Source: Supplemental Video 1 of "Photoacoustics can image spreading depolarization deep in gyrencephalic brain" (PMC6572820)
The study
The authors image the exposed brain of anaesthetised female German Landrace swine with a combined photoacoustic and ultrasound probe, and test whether it can follow blood oxygenation around spreading depolarization (near-complete depolarization of neurons) triggered with potassium chloride (KCl).

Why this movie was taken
It is the "initial wave experiment", in an uninjured brain given its first KCl stimulation. Top: a sagittal plane of the left hemisphere, about 1 cm from the midline, with depth in mm on the vertical axis. Colour is estimated blood oxygenation (sO2), 0% dark blue to 100% yellow, unmixed from four near-infrared wavelengths; white pixels have too little haemoglobin signal. Absolute values depend on location; local changes are more reliable. Red and grey boxes are two regions about 1 mm below the surface, 7.5 mm apart. Bottom: sO2 in each box, in matching colour, against time in min; the blue line marks KCl at 24 min. Playback is 100 times real time; the traces run from about 16.6 to 39.1 min.

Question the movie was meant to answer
Does estimated sO2 change after KCl stimulation, and if so when, where and in what way?

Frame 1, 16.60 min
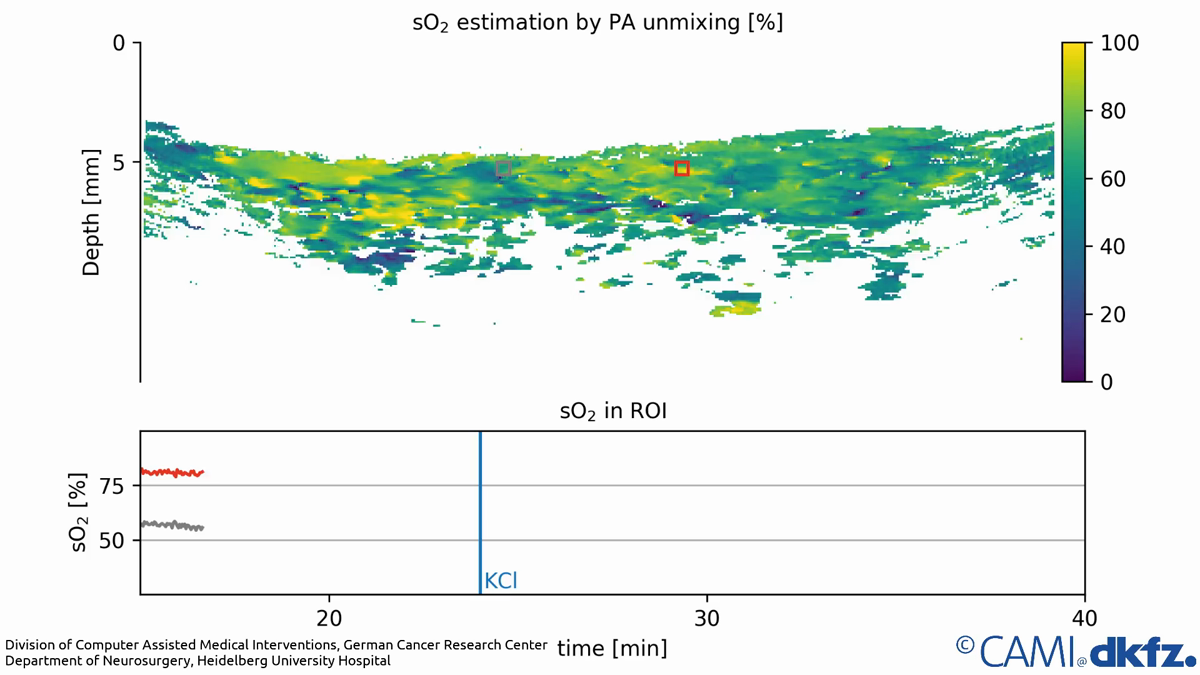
The resting pig cortex is balancing oxygen delivery against use: pial arteries feed penetrating arterioles and capillaries, neurons spend most of their energy on Na⁺/K⁺ pumping to hold their ion gradients, and venules drain the partly deoxygenated blood. Haemoglobin provides the contrast, so each pixel reports the mix of arterial, capillary and venous blood there, not tissue oxygen or neuronal voltage. The perfused tissue forms a band about 3 mm thick under the brain surface, with patchier signal deeper, where too little light probably returns a usable signal.

KCl will raise extracellular K⁺ and should depolarize neurons locally. In other work, such depolarization spreads through grey matter at a few millimetres per minute; pumps then burn extra ATP while arterioles dilate or constrict, so sO2 can rise or fall depending on whether supply keeps up with demand. Two regions 7.5 mm apart can show whether a response arrives at different times.

For now, more than 7 min before KCl, the cortex is at steady baseline: one region holds near 81%, the other near 56–57% with at most a slight downward drift. That gap probably reflects different vessel mixes and location-dependent estimation error, so each region is best judged against its own baseline.

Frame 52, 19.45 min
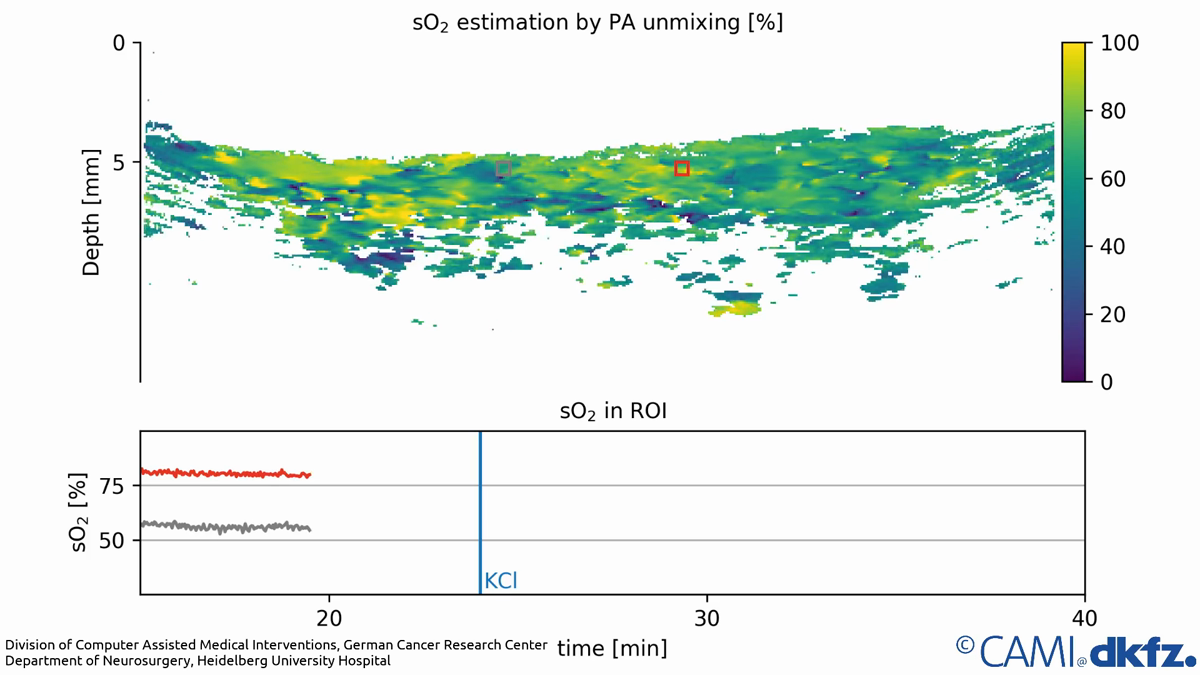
The uninjured cortex is still holding oxygen supply and use in balance, with no visible response over these nearly three minutes and KCl still about 4.5 min away. The higher-sO2 region stays near 80–81%. The lower one wavers around 55–57%, and its slight early decline levels off rather than continuing, which argues against a progressive loss of perfusion there.

The patches of high and low sO2 also keep their places, including the poorly oxygenated patch deep in the tissue. They therefore probably reflect fixed vessel layout plus depth-dependent estimation error, not passing waves of neuronal activity.

The remaining wobble of a point or two probably mixes measurement noise with small fluctuations in blood flow. It sets the yardstick: a response to KCl should be a sustained shift clearly larger than this, and a travelling one should reach the two regions at different times.

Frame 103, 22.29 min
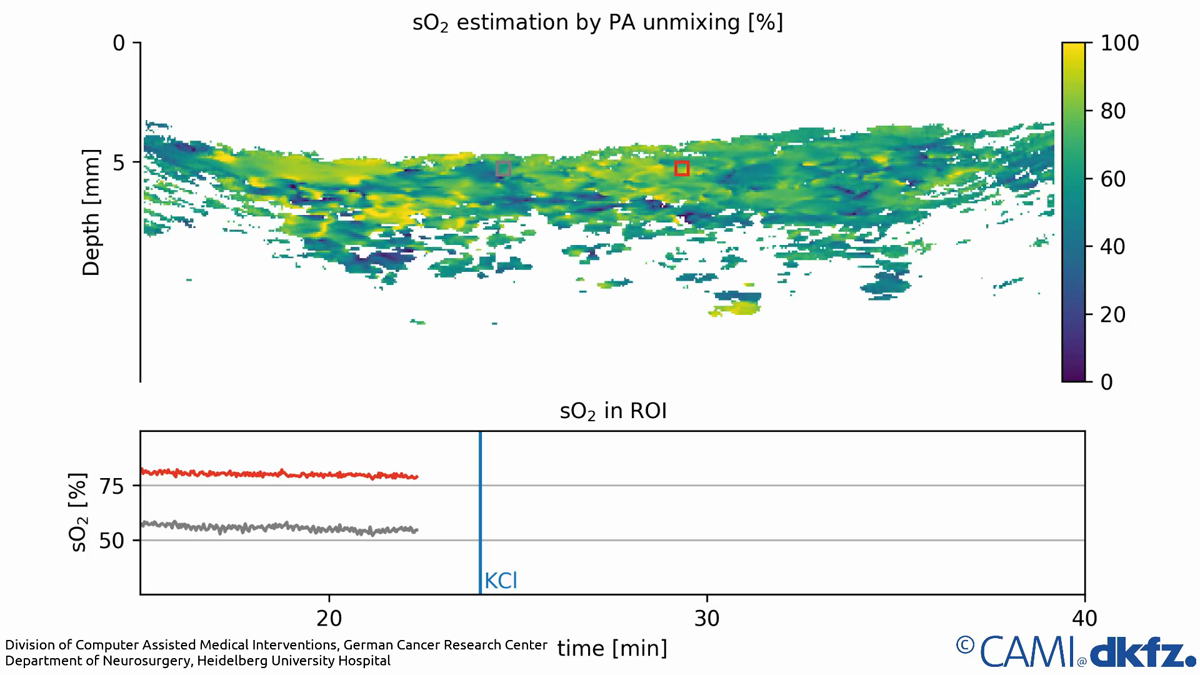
The unstimulated cortex is still close to its resting oxygen balance, with KCl about 1.7 min away and no abrupt or travelling change. Both regions have nevertheless sunk slightly since the recording began: the higher one from about 81% to 79%, the lower one from about 57% to 54–55%, where the earlier decline has resumed after a few level minutes.

The loss is not shared evenly by the tissue. Across the slice more than half of the millimetre-sized patches change by no more than a point, about a third lose more, and about a tenth gain. A fall in arterial oxygenation or blood pressure should lower most vessels together, so it can explain only part of this; slow local changes in arteriolar tone, uneven cooling of the exposed brain or instrument drift could add the rest, and sO₂ cannot separate them. A depolarization is unlikely, since it should bring a deeper fall that passes from place to place within minutes.

Any KCl response must therefore be judged against this gently falling baseline, as a clear break in slope.

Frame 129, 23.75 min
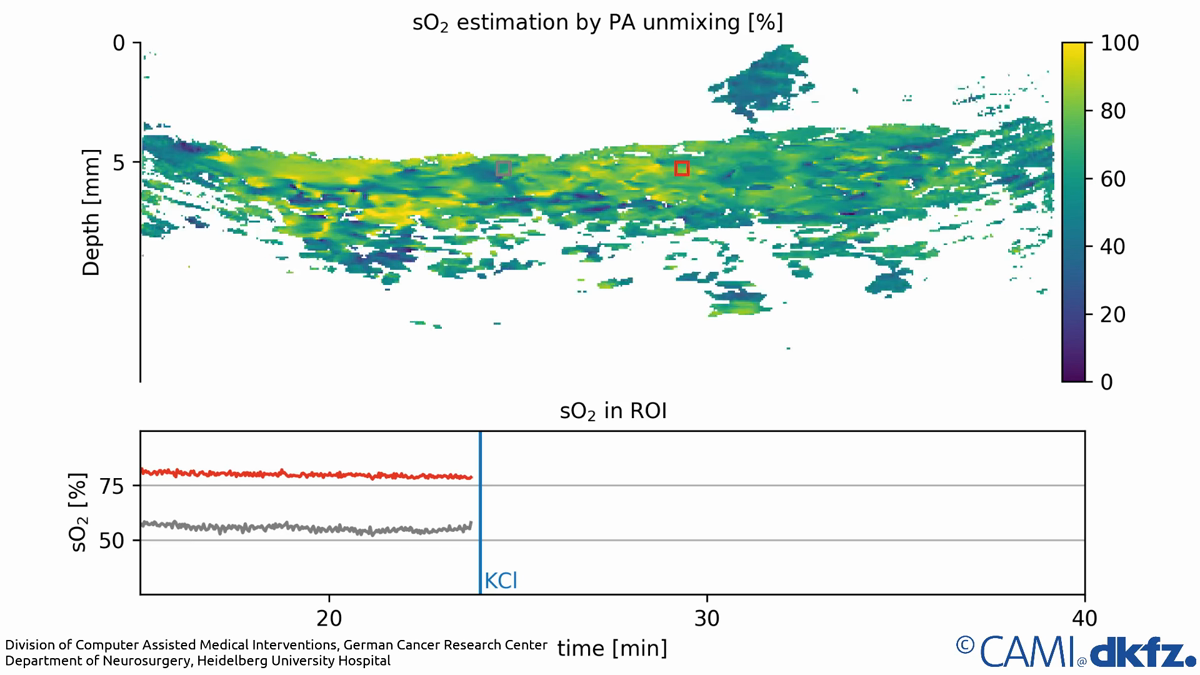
The cortex itself shows no depolarization response yet; what has changed is outside the tissue. Just before the KCl mark, an absorbing object appears above the brain surface, a few millimetres to the side of the higher-sO₂ region and roughly 10 mm from the lower one. It is probably the KCl applicator or the hand-delivered drop arriving. Its "sO₂" near 40% should not be read as blood, because the unmixing assumes haemoglobin.

The higher region stays near 78–79%. The lower one holds around 54–55%, then ticks up to about 57% in the last seconds. Small patches in the cortex and the deep, well-oxygenated patch roughly beneath the object change at the same time. Altered light, acoustic reflections or slight tissue displacement explain this better than neurons or vessels responding at once over such distances.

If KCl is delivered there, a spreading wave should reach the higher-sO₂ region first and the lower one minutes later.

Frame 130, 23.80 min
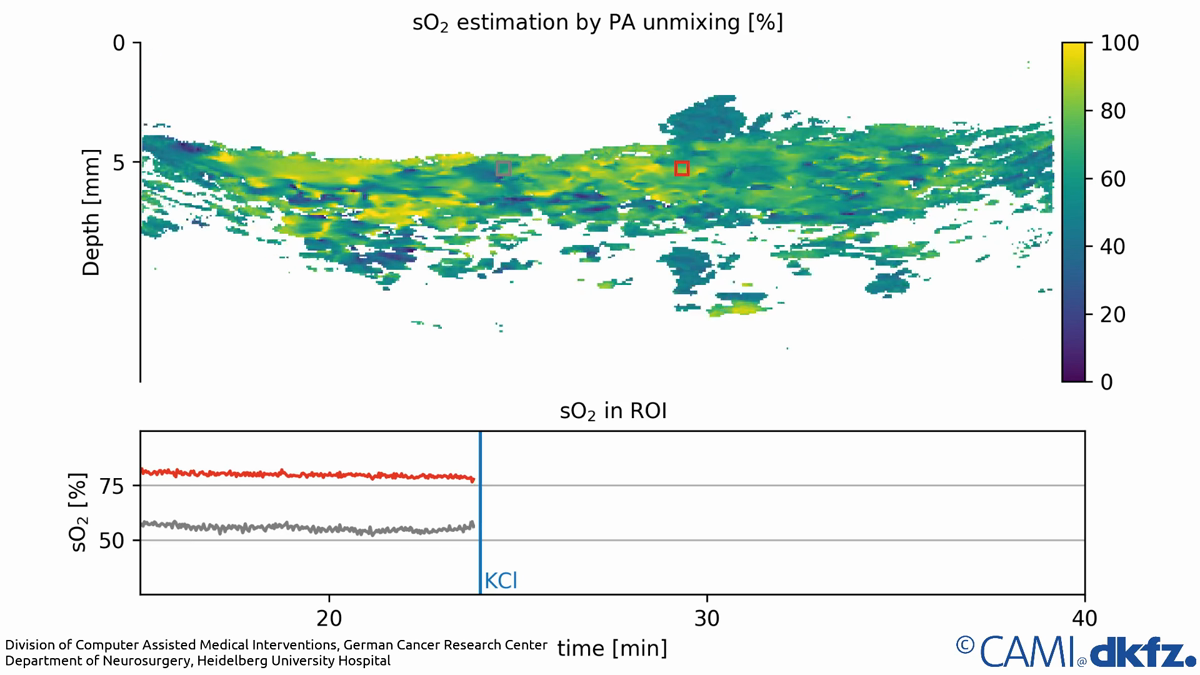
The cortex is still at rest, and what arrives is the stimulus rather than a response. Within about 3 s the absorbing object comes down onto or very near the brain surface and shifts sideways, now almost above the higher-sO₂ region and roughly 8–9 mm from the lower one. Sideways travel suits a hand-held applicator better than a falling drop. The contact site is therefore closer to the higher region than its position a moment ago suggested.

The higher region slips to about 77%, while the lower one stays near 56–57%. With the object just above it, shading or slight pressure on surface vessels could explain so small a dip, and KCl delivery itself is not visible here. A new low-sO₂ patch appears several millimetres below the contact site at the same moment, probably an acoustic reflection of the object rather than blood desaturating.

If KCl is released here, the higher region should respond almost at once, and a wave travelling at a few millimetres per minute should need about two to four minutes to reach the lower one.

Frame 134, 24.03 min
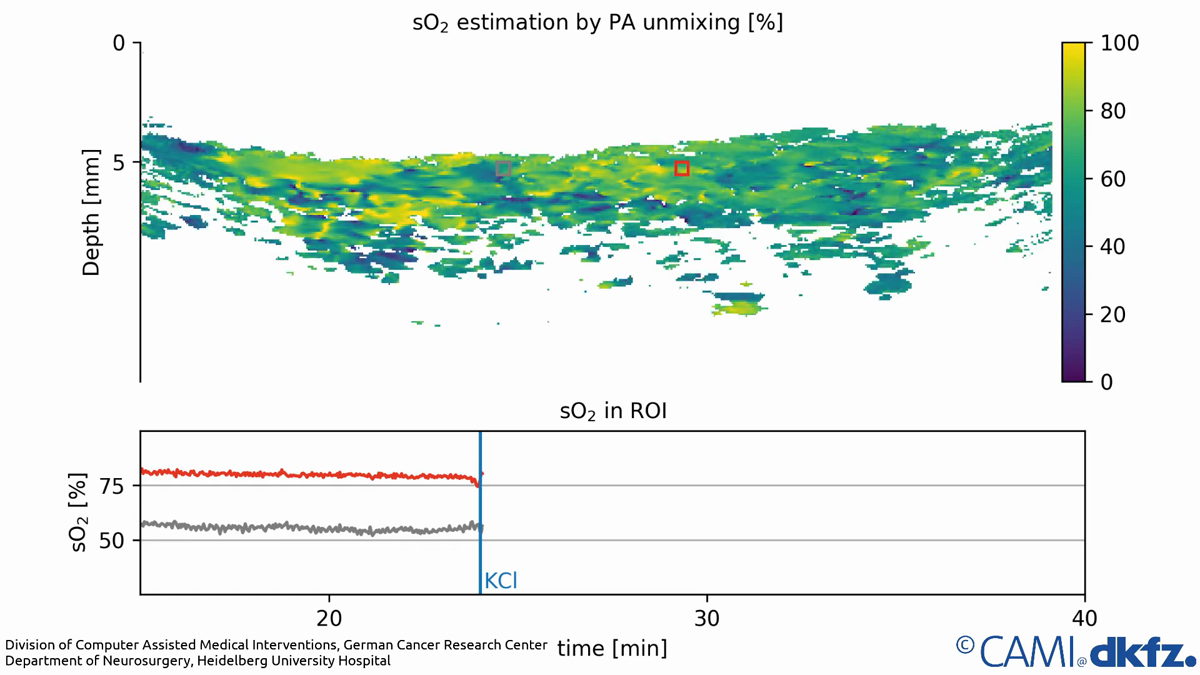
The stimulus has just been applied, and the cortex shows no clear depolarization response yet. The object stays at the brain surface above the higher-sO₂ region for about another 10 s, then is gone by the KCl mark, as expected if an applicator touched down, released KCl and was lifted away. The release itself is not visible.

The higher region sinks to about 75% during contact and springs back to roughly 80% once the object leaves. Recovery within seconds fits relief from shading or light pressure on surface vessels better than neurons consuming extra oxygen, which should outlast the contact. The low-sO₂ patch several millimetres below also vanishes with the object, supporting the reflection reading. The lower region stays near its usual mid-50s.

K⁺ is probably now diffusing into the superficial cortex and depolarizing neurons there. In other work, the vascular response lags depolarization by seconds or more, so a genuine one should appear as a new, sustained shift with the object absent.

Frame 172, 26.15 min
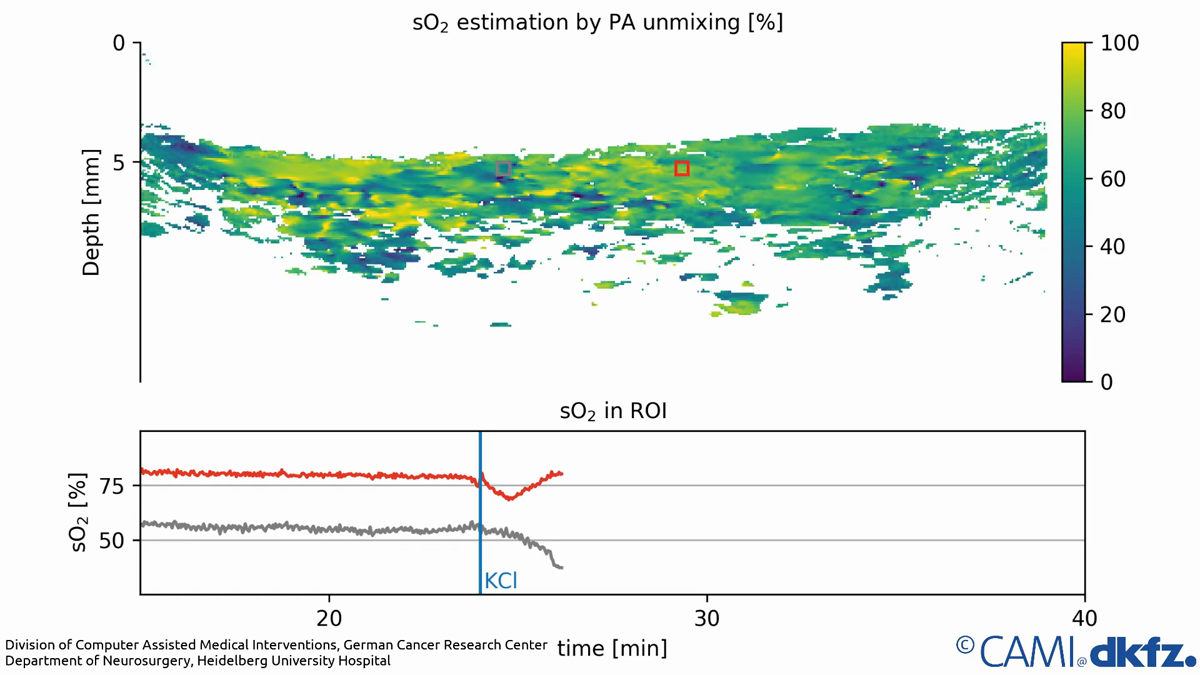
The cortex now responds, with oxygenation falling first at the KCl contact site and then farther away on both sides, as expected of a spreading depolarization. The higher-sO₂ region slides from about 80% to 69% by 24.8 min, then recovers to 80–81%. Tissue from there to about 5 mm on the side away from the lower region bottoms at nearly the same time (24.4–24.9 min), about the footprint of the applicator, so K⁺ probably wetted a patch a few millimetres wide. From that patch the low-oxygen band moves outward, reaching 8–10 mm from the higher region at about 25.5–26 min, roughly 4 mm/min, while the tissue behind it climbs well above its pre-KCl level.

On the other side, the lower region sags gently, then falls faster, reaching about 37% just as the first has recovered. Its low point comes at least 1.3 min later over 7.5 mm, at most about 6 mm/min. Such opposite behaviour argues against a shared change in blood pressure or arterial oxygen. Its early sag, within about a minute of KCl, is sooner than I predicted.

Neurons and glia are probably pumping ions back faster than blood supplies oxygen. In rat cortex, KCl first causes a brief vasoconstriction, then strong dilation [PMC9714680]; the same order would fit here, though sO₂ alone cannot separate demand from flow.

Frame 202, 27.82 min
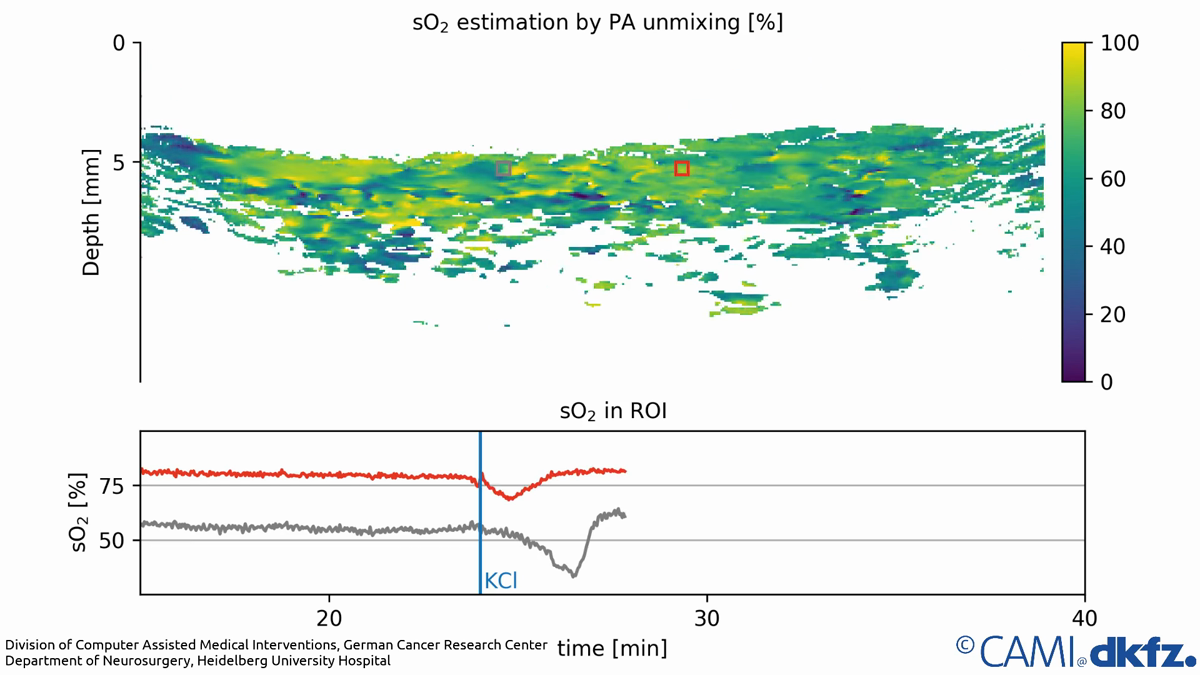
The second cortical region now completes the same fall-and-recovery sequence as the first, supporting a travelling depolarization. Its sO₂ bottoms near 33–34% at about 26.5 min, regains its mid-50s baseline within roughly half a minute, and overshoots to about 64% before easing to 61%. The troughs are about 1.7 min apart over 7.5 mm, an apparent 4.4 mm/min, close to the outward speed on the opposite side and within the 2–6 mm/min known from other brains [PMC9714680]. The true speed could differ if the wave crossed this plane obliquely.

The wave does not stop there: about 5 mm beyond this region, patches bottom at about 27.4 min, 5–6 points below their pre-KCl level, and begin to rise. On the other side of the KCl site, tissue 8–10 mm away that had just desaturated rebounds by about 10 points by 27.2 min.

So abrupt a rebound after a slow fall suggests arterioles dilating and flushing in oxygenated blood, though falling demand may contribute. Near the KCl site, sO₂ holds at 81–82%, a few points above its pre-KCl level, so supply probably still exceeds use. Not every patch follows: tissue between the two regions shows little dip or overshoot, perhaps because larger vessels dominate its signal.

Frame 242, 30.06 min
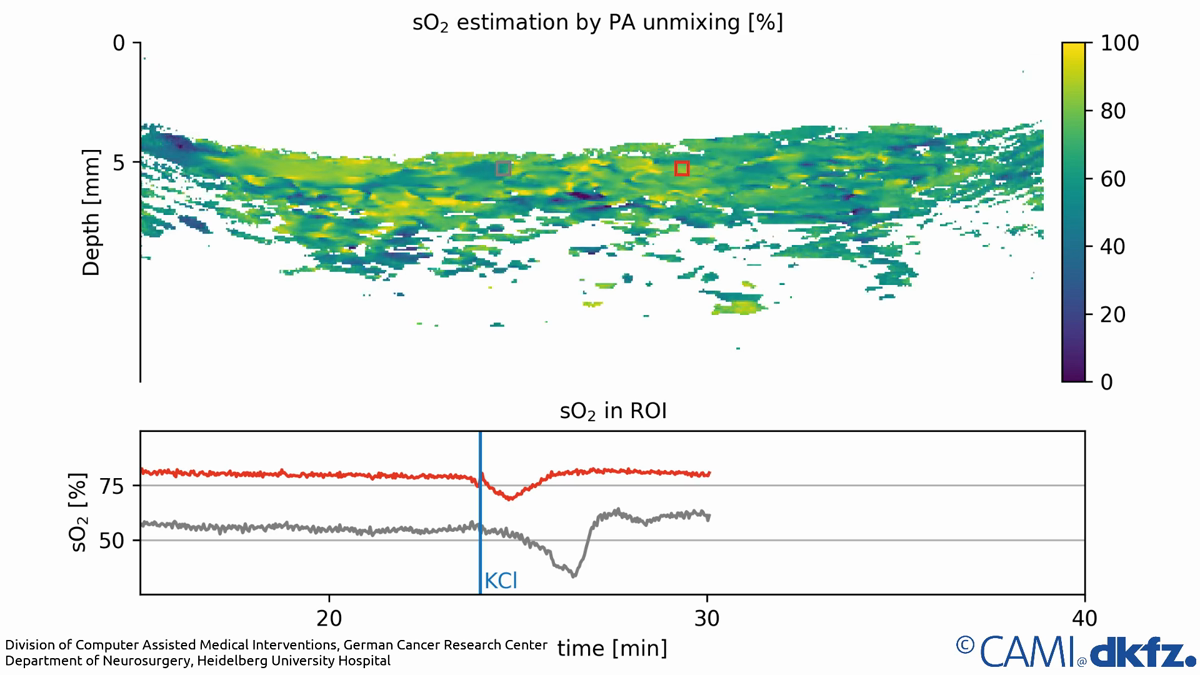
The cortex is now in the recovery phase behind the wave, with neurons and glia presumably having restored most of their ion gradients and no second wave visible in either region. The lower-sO₂ region does not settle smoothly: after its overshoot to about 64% it eases to roughly 58% near 28.4 min, then climbs back and holds around 60–62%, still about 6 points above its pre-KCl level. This slow undulation probably reflects arteriolar tone readjusting after the dilation, since a repeat depolarization should produce a far deeper fall. Near the KCl site, sO₂ eases from about 82% to 80%, within a point or two of its pre-KCl level, so the surplus there is fading.

The oxygen surplus meanwhile appears farther out. About 14 mm from the higher-sO₂ region, on the side away from the lower one, tissue gains roughly 8 points and peaks at about 28.5–29 min, when a wave of about 4 mm/min should already have passed. About 5 mm beyond the lower region, patches that bottomed near 27.4 min also regain most of their loss. At the far edge beyond the lower region, the poorly oxygenated patch changes little; it had begun to darken before the KCl mark, too early for a wave, so it says nothing about arrival there.

In other brains, prolonged low flow often follows the wave; in these two regions sO₂ stays above or at baseline so far, though reduced metabolism could mask lower flow.

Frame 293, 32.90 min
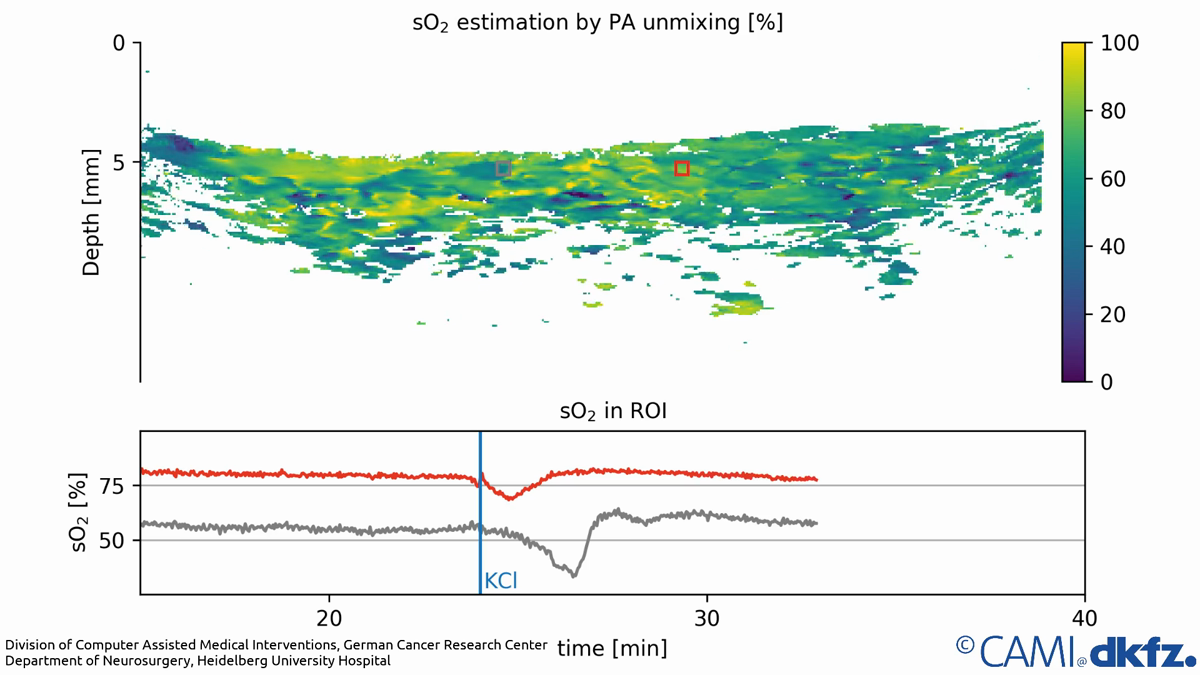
The cortex is slowly giving up its post-wave oxygen surplus, probably as arterioles regain resting tone after the dilation. Near the KCl site, sO₂ eases from about 80% to 77–78%, at or about a point below its level just before contact. The more distant region declines from about 61% to 57–58%, still roughly 3 points above its pre-KCl baseline. It was flushed later and more strongly, so a longer-lasting surplus there makes sense.

Both regions fall together, without the earlier delay, and no second wave appears. The loss is about 1 point per minute, several times faster than the pre-KCl drift, so fading dilation probably accounts for most of it. The tissue as a whole follows: averaged over the slice, the surplus of about 2 points at 28 min is gone by now.

Some places have already passed below their starting level. Poorly oxygenated patches beyond the KCl site, on the side away from the distant region, enlarge from about 6% to 10% of that tissue. This could be the start of the low-flow phase known from other brains; continued drift could explain part of it.

